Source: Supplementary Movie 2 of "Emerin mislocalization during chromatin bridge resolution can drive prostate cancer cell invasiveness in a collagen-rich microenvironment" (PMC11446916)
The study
The authors examine where the nuclear envelope protein Emerin is found in human prostate cancer cells, including in micronuclei (small chromatin-containing bodies separate from the main nucleus), how different micronuclei arise, and whether Emerin's location relates to cell behaviour.

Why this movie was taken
It is one of several live recordings following cells through division. The cells are PC-3 human prostate cancer cells stably expressing EGFP-tagged Emerin, on collagen-coated glass, treated with the topoisomerase II inhibitor ICRF-193 (written IRCF-193 in the legend). Emerin-GFP is colour coded; no colour key is given, but the scale appears to run from blue (weak) through green and yellow to red (strong), over a purple-grey image of the cells that looks like transmitted light. There is no separate DNA marker. Single panel, Leica SP8 confocal, 287 frames about 5 min apart, with a printed clock running from 0 to 1430 min. Scale bar 10 µm.

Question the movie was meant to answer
How do Emerin distribution and the shape of the cells and their nuclei change over time as drug-treated cells divide?

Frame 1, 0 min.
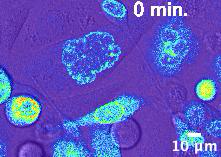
Emerin is an inner nuclear membrane protein that binds lamins and, through BAF, chromatin, so Emerin-GFP outlines the nuclear envelope in interphase. When the envelope breaks down in mitosis, Emerin normally disperses into the ER, then returns to the chromosomes as the envelope reforms. ICRF-193 locks topoisomerase II in a closed clamp, leaving sister DNAs entangled. Cells that enter mitosis may then fail to separate their chromosomes, and the envelope reforms around polyploid, lobed or fragmented chromatin. The experiment asks where Emerin goes and how cells and nuclei change shape.

The population is already mixed. One flattened cell has a giant nucleus about 45 µm across, with a scalloped Emerin rim, against roughly 20 µm for a smooth oval nucleus nearby; it has probably gone through a failed division, though PC-3 cells also vary in ploidy. Another has a lobed nucleus or several nuclei, with Emerin concentrated where the lobes meet. A spindle-shaped cell carries Emerin on its nuclear rim and through its cytoplasm, probably in the ER. In a rounded cell, strong Emerin surrounds a weaker centre, which would fit mitotic ER around chromosomes, but without a DNA marker rounding before death is also possible. The small, uniformly bright sphere may be a dying cell.

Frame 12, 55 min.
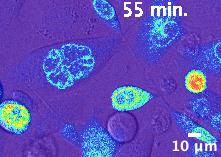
The giant nucleus begins to refold. Its Emerin, mostly a scalloped rim until about 35 minutes, comes to trace membrane partitions that divide it into lobes, while the nucleus narrows from about 45 to 40 µm. Emerin on these inward sheets suggests deep envelope folds or closely packed nuclei, as expected if the envelope had reformed around unseparated, tangled chromatin. The partitions sharpen frame after frame from about 40 minutes, so a real change, perhaps an approach to mitosis, is likelier than a focus shift alone. A rim is still present, so the envelope has not broken down.

The spindle-shaped cell pulls in its tail within 10 minutes, re-extends, then shortens into a teardrop, probably through changing adhesion and actomyosin contraction. It keeps a nuclear rim through most of this, so the early contraction is not mitotic rounding. By 55 minutes Emerin surrounds two dim compartments, perhaps nuclear lobes.

The large rounded cell has not divided, leaving mitotic delay or rounding before death possible. The small sphere brightens without shrinking and shows a small dimmer centre, weakening my earlier dying-cell reading; focus could contribute.

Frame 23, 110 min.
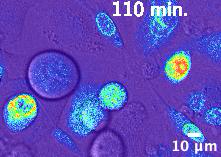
Two cells appear to enter mitosis, so their Emerin loses its nuclear envelope pattern as they round up. In the giant cell, the folding lobed nucleus becomes smaller and more crumpled by 65 minutes while the cell is still spread. At 70 minutes Emerin is already faint and diffuse in a cell that still has pointed ends, and by 75 minutes that cell is a sphere. This order fits prophase folding, then envelope breakdown releasing Emerin into the ER, with cortical tension and adhesion loss completing the rounding.

The teardrop cell rounds by 60 minutes and likewise loses its rim. Neither cell has furrowed by 110 minutes; entangled chromosomes could delay division, but it is too early to call failure.

The small bright sphere enlarges, elongates and moves, so dying now looks unlikely. The already rounded cell loosens its shape, with Emerin concentrated around an off-centre dim compartment. That could mean envelope reassembly without division, or an interphase nucleus throughout.

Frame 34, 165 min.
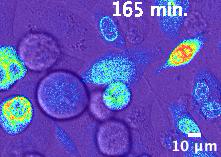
The giant cell stays in mitosis, or at least in a mitosis-like state: about 90 minutes after losing its envelope pattern, it is still spherical with faint, dispersed Emerin and no furrow. The smaller rounded cell also has no furrow or new rim. Both fit a delay caused by entangled chromosomes, through the decatenation checkpoint or the spindle checkpoint, but this movie cannot tell which.

Between them, an interphase cell crawls about 40 µm. Its front extends first, its body narrows in the gap with Emerin outlining a compact nucleus by 155 minutes, then its rear follows within 10 minutes. The nucleus probably deforms as it passes, though the cell may partly crawl beneath its neighbours.

The formerly spherical bright cell spreads into a spindle with Emerin still strongest around its nuclear region, further evidence that it was viable. The strongly labelled round cell keeps its off-centre dim compartment, favouring an interphase nucleus over continuing mitosis. A cell with two Emerin-poor compartments enters from the side, so its history is unknown.

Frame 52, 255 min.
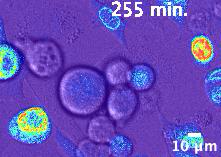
The giant cell is probably still held in mitosis. About three hours after losing its envelope pattern, it remains a sphere with dispersed Emerin, no furrow and no new rim. That is long compared with the roughly one hour many cultured cells need, and fits a checkpoint held by entangled chromosomes, though mitosis remains inferred without a DNA marker. The small round neighbour also fails to furrow; its Emerin turns weaker and more even between about 195 and 240 minutes, perhaps by dispersing into the ER, or because the cell rises out of the confocal plane.

Rounding need not mean mitosis. The strongly labelled spindle cell retracts both tips within 15 to 30 minutes, yet keeps structured, concentrated Emerin, pointing to adhesion loss and contraction. In the round cell with the off-centre compartment, a clearer Emerin rim now supports an interphase nucleus.

The crawling cell turns, passes the rounded cluster and leaves view. The spread cell's oval nucleus now shows an Emerin-lined fold, too recent to call prophase.

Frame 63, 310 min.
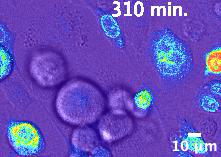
The giant cell stays rounded about four hours after losing its envelope pattern, still without a furrow or a new Emerin rim, so prolonged mitotic arrest remains the best reading. Its dispersed Emerin fades and narrows toward the cell centre, perhaps because the cell is rising out of the confocal plane; nothing yet shows envelope reassembly.

The other cell that lost its rim, now the small Emerin-positive cell in the cluster, blebs violently between 265 and 275 minutes and emerges as a smooth body about 14 µm across, down from 20. Mitotic exit often brings such blebbing, so this could be cytokinesis with a second daughter hidden above or below; apoptotic shrinkage would also fit. Its Emerin brightens sharply between 295 and 305. By 310 minutes a compact Emerin-rich body overlaps an Emerin-poor bulge, as two stacked bodies would, though a change of height is possible.

Beside the giant cell, an Emerin-poor cell retracts its tail and rounds up; its nuclear state cannot be read. The lobed cell present from the start moves back in from the edge of view, with Emerin still strongest where its lobes meet. The spread cell's oval nucleus keeps its rim throughout, so its earlier fold did not lead to envelope breakdown here.

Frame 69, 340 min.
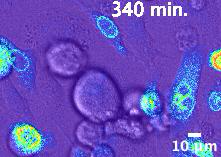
An Emerin-poor round cell beside the giant cell abruptly loses its smooth surface. It is intact at 320 minutes, flattens by 325 and breaks into lobes and granular bulges over the next 10 minutes. That speed fits apoptotic fragmentation, but also the violent blebbing that can accompany mitotic exit, when a contracting cortex tears away from the membrane. Without a DNA or death marker I cannot yet separate these.

The giant cell stays arrested, about four and a half hours after losing its envelope pattern. It becomes slightly oval and keeps faint, central Emerin, with no furrow or rim. The granules at its lower edge may belong to its neighbour.

The small Emerin-rich cell becomes oval, with Emerin in two side-by-side patches at 320 minutes, rounds again, then extends a protrusion by 340. Respreading weakens my suggestion that it was dying, and the two patches could be overlapping daughters or nuclear lobes.

The lobed cell crawls toward the cluster, its nucleus moving roughly 35 µm and ending up near its front. Emerin rings separate nuclear compartments and is strongest where they meet, supporting a lobed or multinucleated interphase cell.

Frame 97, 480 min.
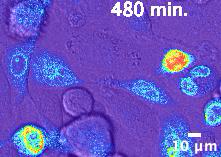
The small Emerin-rich cell, which lost its nuclear rim at about 60 minutes, now resolves into two cells, so it has probably divided. By 365 minutes a compact body and a thin spindle meet at an Emerin-rich neck; they pull apart by about 385, spread, and crawl away in opposite directions until roughly 70 µm separates their centres. One shows an oval Emerin rim by about 445 minutes, as an envelope reforms; the other's nuclear outline is weaker and irregular. From about 455 minutes a thin thread still joins their facing tips across a patch of granules. A chromatin bridge made of tangled DNA would fit, but an ordinary membrane tether looks similar without a DNA marker.

The cell that broke into lobes becomes smooth round bodies by about 385 minutes, one of which then flattens. That favours survival, perhaps after an irregular division.

The giant cell still has no furrow or Emerin rim nearly seven hours after losing its envelope pattern. By 480 minutes it turns angular and its Emerin looks broader, perhaps early respreading, though neighbours also deform it.

Farther away, one cell shows two Emerin-ringed nuclei in apparently shared cytoplasm. A large cell without a visible rim rounds at about 460 minutes, and its edge is bubbly by 480.

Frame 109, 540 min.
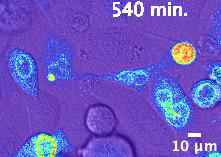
One of the two daughters gains a compact, Emerin-rich body, about 4 to 5 µm across, while it is still joined to its sister. A small spot appears beside the nucleus at 510 minutes, is strong by 515 and persists, whereas the main nuclear outline stays weak and irregular. The thread to the sister, roughly 65 µm away centre to centre, now carries weak Emerin along its length, so membrane spans it. A micronucleus made from chromatin mis-sorted by the faulty division, or budded as the bridge pulls on the nucleus, would fit. The body first appears on the side of the nucleus away from the thread, so it is not simply the bridge's base, and movement into focus or a membrane aggregate remains possible. DNA content is unproven.

The large blebbing cell probably dies. Its edge is coarsely bubbly by 510 minutes, then its Emerin signal largely disappears by 515 and a faint granular remnant stays, as expected if its membranes rupture.

The lobed cell crawls back fully into view, its joined lobes still meeting at Emerin-rich borders. The brightest cell elongates, then rounds within 10 minutes; mitotic entry is unproven. The giant cell, now partly out of view, remains rounded with dispersed Emerin, weakening my respreading suggestion.

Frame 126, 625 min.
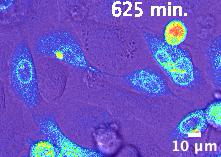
The daughters remain joined while the Emerin-rich body persists, so the link is not a brief remnant of cytokinesis. Between 605 and 625 minutes an Emerin-rich streak, roughly 6 to 9 µm long, reaches from the tip of the daughter carrying the body along the thread, and a fainter thread continues to its sister. Nuclear membrane drawn out along a chromatin bridge would fit, though ER in a membrane tether could look the same. The body stays compact and bright, travelling with the nucleus as its cell turns and stretches; a brief focus change is now unlikely to explain it.

In the cell with joined nuclear lobes, Emerin stays concentrated where they meet while the cell crawls about 30 µm toward its bright neighbour, drawing out a tail by 580 minutes and retracting it by 610. The lobes neither separate nor fuse.

The smooth, Emerin-poor round cell abruptly shrinks and blebs between 585 and 595 minutes and looks like two joined bodies by 605. Apoptosis is possible, but so is blebbing during an irregular division. Its larger round neighbour, probably the giant cell, slips largely out of view, leaving its fate unresolved.

The brightest cell stays round without a furrow, its Emerin becoming strongest centrally. Mitotic arrest remains unproven.

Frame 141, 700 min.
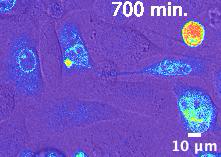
The two daughters stay linked, and their link appears to shape the spindle cell's migration. As the spindle daughter moves away between 675 and 700 minutes, its rear is drawn into a thin, weakly Emerin-positive tail that runs through the granular patch toward its sister, so it probably pulls against the remaining thread as well as against slowly released adhesions.

The Emerin-rich body remains beside the other daughter's nucleus as this cell becomes more compact. That nucleus now shows a clearer, irregular Emerin outline with ring-like inner compartments by 700 minutes, probably folds or lobes. The body stays far brighter than this envelope, so Emerin is concentrated locally rather than raised throughout the cell. That fits an Emerin-loaded micronucleus, but its DNA content is still unproven.

The cell that blebbed near 590 minutes becomes smooth rounded bodies by 640 and flattens by about 655, so it probably survives; death now looks less likely than an irregular mitotic exit.

The cell with joined lobes leaves its bright round neighbour and crawls roughly 40 µm, yet its Emerin-rich junction persists, suggesting stable membrane contacts or folds. The bright cell stays round for over two hours without furrowing or a resolved rim, in mitotic arrest or as a rounded interphase cell.

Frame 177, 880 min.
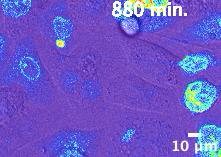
The daughters probably separate in this interval, about eight hours after they became distinct. Around 800 to 815 minutes a thread with weak Emerin still joins them, and the Emerin-rich body has swung toward its base. After about 835 minutes I can no longer follow Emerin across the gap; the spindle daughter rapidly moves on, the distance between the cells grows from about 70 to 105 µm, and its trailing process retracts until it is a compact oval. A bridge that breaks or slips free under tension would fit, although the break itself is not resolved.

The body neither disperses nor joins the main nucleus as its cell crawls roughly 30 µm. It swings from one side of the trailing nuclear edge to the other, and its Emerin becomes slightly stronger. It therefore existed before the link was lost and outlasts it. A fixed envelope fold is less likely than a micronucleus carried near the nucleus; DNA content remains unproven.

The bright round cell probably becomes the smooth, refractile sphere: its Emerin dips near 780 minutes, recovers by 800, then is faint by 820, without a furrow. Death with loss of GFP, or detachment out of the confocal plane, would fit. The cell with joined lobes rounds up by 880 minutes but keeps Emerin-lined partitions, so this is not yet envelope breakdown.

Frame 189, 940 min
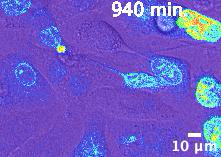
The micronucleus-like body now seems physically coupled to its main nucleus. It stays on one side of the trailing edge until 930 minutes, then swings across within 10 minutes while the nucleus draws into a taper pointing at it. Forces from the cytoskeleton or a strand of membrane or chromatin could explain this; DNA content is still unproven.

The spindle daughter reverses direction and crawls roughly 40 µm back toward its sister, stretching its nucleus by 890 minutes and sending a long, thin process ahead of it that reaches toward the granules beside the body. It may be following a remnant of the old link, and the body's swing toward that side happens as the process nears; pulling through a surviving strand is possible but not resolved. A newcomer with an Emerin rim and inner streaks, probably folds or lobes, crawls in after 910 minutes and touches or overlaps the spindle's rear by 940. Folded nuclei therefore do not prevent migration.

The rounded cell with joined lobes keeps its Emerin-lined partitions for the full hour, so its rounding looks like lost spreading in interphase rather than mitotic entry. A very Emerin-rich cell beside the refractile sphere also shows several Emerin-poor compartments, fitting a multilobed nucleus of unknown origin.

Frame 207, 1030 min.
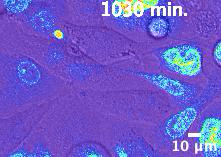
The cell with joined nuclear lobes respreads and migrates without entering mitosis. Probably the rounded cell from the previous note, it crawls inward after 940 minutes and by 970 has a small and a large lobe meeting at an Emerin-rich junction. It elongates until about 1000, then shortens, and the lobes swing into a notched, heart-like arrangement. The junction persists throughout, so cell-shape forces rearrange the lobes around a stable fold or contact, without splitting them.

The newcomer with the streaked nucleus slips past the spindle cell, then turns away and keeps its rim, while the spindle reverses again, trailing its long process. The very Emerin-rich multilobed cell passes across the refractile sphere, which re-emerges intact by 1000 minutes; the sphere fits a detached or dead cell.

The micronucleus-like body stays bright beside its main nucleus, whose taper relaxes. A small gap appears by 1030 minutes, arguing for a separate body and against a short, rigid connection.

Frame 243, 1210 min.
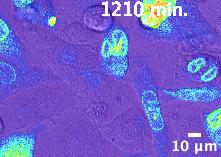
A spread, Emerin-poor cell next to the micronucleus-like body probably attempts mitosis and exits it unevenly. It rounds between 1035 and 1050 minutes into a smooth sphere about 25 µm across and stays so until 1150. By 1155 its surface breaks into granular bulges, which resolve by 1180 into a small round body and a larger elongated one. The small body then flattens and merges into a spread outline from about 1200, while the larger is still compact at 1210. A mitosis of under two hours ending in blebbing and an unequal division would fit tangled chromosomes; extreme blebbing that pinches off part of the cell is also possible, because weak Emerin hides the nuclear state. Respreading makes simple death unlikely.

Near the opposite edge, two parallel, Emerin-ringed oval nuclei face each other by 1210. They resemble recent sister nuclei with reformed envelopes, but they arrived from the edge, so division or a binucleate cell are both possible.

The cell with joined lobes crawls about 50 µm, passing over or against the spindle cell near 1120, and keeps its Emerin-rich junction. The streaked nucleus narrows and lengthens with its rim intact. The micronucleus-like body persists at the nuclear periphery, now 11 hours after appearing, so its Emerin enrichment is stably maintained.

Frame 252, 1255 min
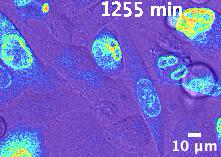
The paired nuclei now look more like a binucleate cell than separated daughters. They move about 20 µm together inside what looks like one cell outline, with no furrow resolved between them. Failed cytokinesis, as expected when tangled chromosomes block the cleavage plane, could produce this, but its origin was not seen. One of these nuclei narrows at its middle by 1240 minutes and shows two Emerin-ringed lobes by 1255, so its envelope is still changing shape; rotation could contribute.

The thin neighbouring cell retracts its long process by 1220 and then overlaps a refractile sphere. Its Emerin soon extends past the sphere's edge, favouring two cells over one rounding.

The cell with joined lobes compacts, and its Emerin-rich junction now encloses small Emerin-poor compartments, perhaps minor lobes or micronuclei. The streaked nucleus widens again, rim intact, showing reversible deformation. The Emerin-poor sphere disappears by 1220; respreading or detachment would fit. The micronucleus-like body persists.

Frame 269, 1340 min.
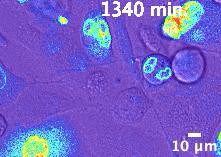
The cell with paired nuclei rounds up without entering mitosis: between 1270 and 1300 minutes it pulls in to a single smooth outline about 20 µm across, yet both nuclei keep bright Emerin rims. Reading it as binucleate is now stronger, since no furrow separates them, while their changing notches suggest envelopes reshaped as the cell loses adhesion. The thin neighbour withdraws from the refractile sphere by about 1310, leaving it intact and confirming two cells.

The micronucleus-like body stays compact and Emerin-rich while the envelope of its own nucleus becomes too faint, or too far out of view, to follow. The contrast supports Emerin being held locally in the body. Whether it is still tethered cannot be judged: the brighter nucleus at the edge of view belongs to a neighbour, so distance from it says nothing about transport.

The strongest Emerin in the brightest multilobed cell becomes concentrated where two lobes meet. The streaked nucleus narrows as its cell migrates out of view, rim intact. The large spread cell leaves view between 1325 and 1340, probably through rapid rear retraction.

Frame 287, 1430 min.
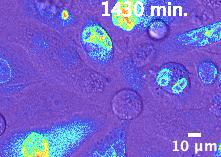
The large refractile sphere beside the binucleate cell abruptly loses its smooth surface: intact at 1380 minutes, it breaks into granular lobes by 1385. The lobes become rounder by 1405, and from 1410 a body with a thin Emerin rim emerges at the same place, its rim clearer by 1430. This would fit violent blebbing at mitotic exit followed by envelope reassembly in one product. Apoptotic break-up with another cell arriving is also possible, since part of the material leaves view and no DNA marker shows what the body contains.

The binucleate cell, beside it throughout, stretches, then broadens to about 26 µm. Both nuclei turn and change outline with rims intact, so its rounding reverses in interphase. An Emerin-poor cell nearby rounds into a smooth sphere by 1430; mitotic entry is possible, but its nuclear state is hidden. The older, smaller sphere next to the brightest multilobed cell stays smooth and does not break up.

The cell with joined lobes extends a tail and retracts it, keeping its Emerin-rich junction. The micronucleus-like body remains Emerin-rich about 15 hours after appearing. Local Emerin enrichment therefore outlasts large changes in cell shape, though its DNA content remains unproven.

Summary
Emerin sits in the inner nuclear membrane, so its rim reports a formed envelope, and it normally disperses into the ER in mitosis. ICRF-193 leaves sister DNAs entangled. One small cell loses its rim at about 60 minutes, blebs at 265–275, and resolves into two cells meeting at an Emerin-rich neck by 365. The daughters crawl apart, joined by a thin, weakly Emerin-positive thread that can be followed to about 815 minutes. The study's legend reports a chromatin bridge in this movie, and this thread is the best candidate. While linked, one daughter gains a compact, Emerin-rich body at 510 minutes, probably a micronucleus, which persists to 1430.

The giant cell loses its lobed rim by 70 minutes and stays rounded until it leaves view, without a visible furrow; its fate is unknown. Three other rounded cells bleb abruptly near 325, 590 and 1155 minutes, then form smooth bodies that at least partly flatten. This fits irregular mitotic exit better than death. A fourth, near 1385, is unresolved; one blebbing cell near 515 probably dies. A lobed nucleus keeps Emerin-rich junctions, and a probably binucleate cell rounds and respreads in interphase.

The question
Largely answered for one cell. Emerin goes from a rim (55) to dispersed signal (60–255), to a neck between two bodies (365), then to a new rim in one daughter (about 445) and a weak, irregular outline in the other. That daughter holds most of its visible Emerin enrichment in a separate body (540, 880, 1430). The split is partly hidden by overlapping cells, and without a DNA marker the bridge and micronucleus remain unproven. In two other drug-treated movies of this study, cells lost their rims and split about 40 minutes later, also with Emerin-rich necks, so the longer delays here are not universal under the drug. No untreated cells were compared, so effects cannot be assigned to ICRF-193.

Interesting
First, the body appears before the thread is lost, on the side of the nucleus away from it, and stays much brighter than the main envelope. In other work, lagging chromosomes recruit core envelope proteins such as emerin but not nuclear pores or B-type lamins (PMC8080619), and emerin also enriches at nuclear ruptures (PMC11888350). Core-only assembly or rupture could therefore explain it. Timing is clear, identity moderate. A DNA dye with pore, BAF and NLS reporters would separate these; cutting the thread with a laser would test whether tension makes the body.

Second, Emerin concentrates where lobes meet in what appears to be one cell, from 0 to 1430 minutes apart from spells at the edge of view. It could mark a local scaffold or simply stacked membranes. The pattern is clear, the cause uncertain. Comparing lamin A/C, LBR and a general membrane marker, with electron microscopy and FRAP, would separate these.

Third, neither rounding nor sudden blebbing is a safe readout here: some round cells keep their rims, and some blebbing cells become smooth and spread. I am fairly sure. Reporters for DNA, cyclin B1 and caspase activity would separate interphase rounding, mitotic exit and death.

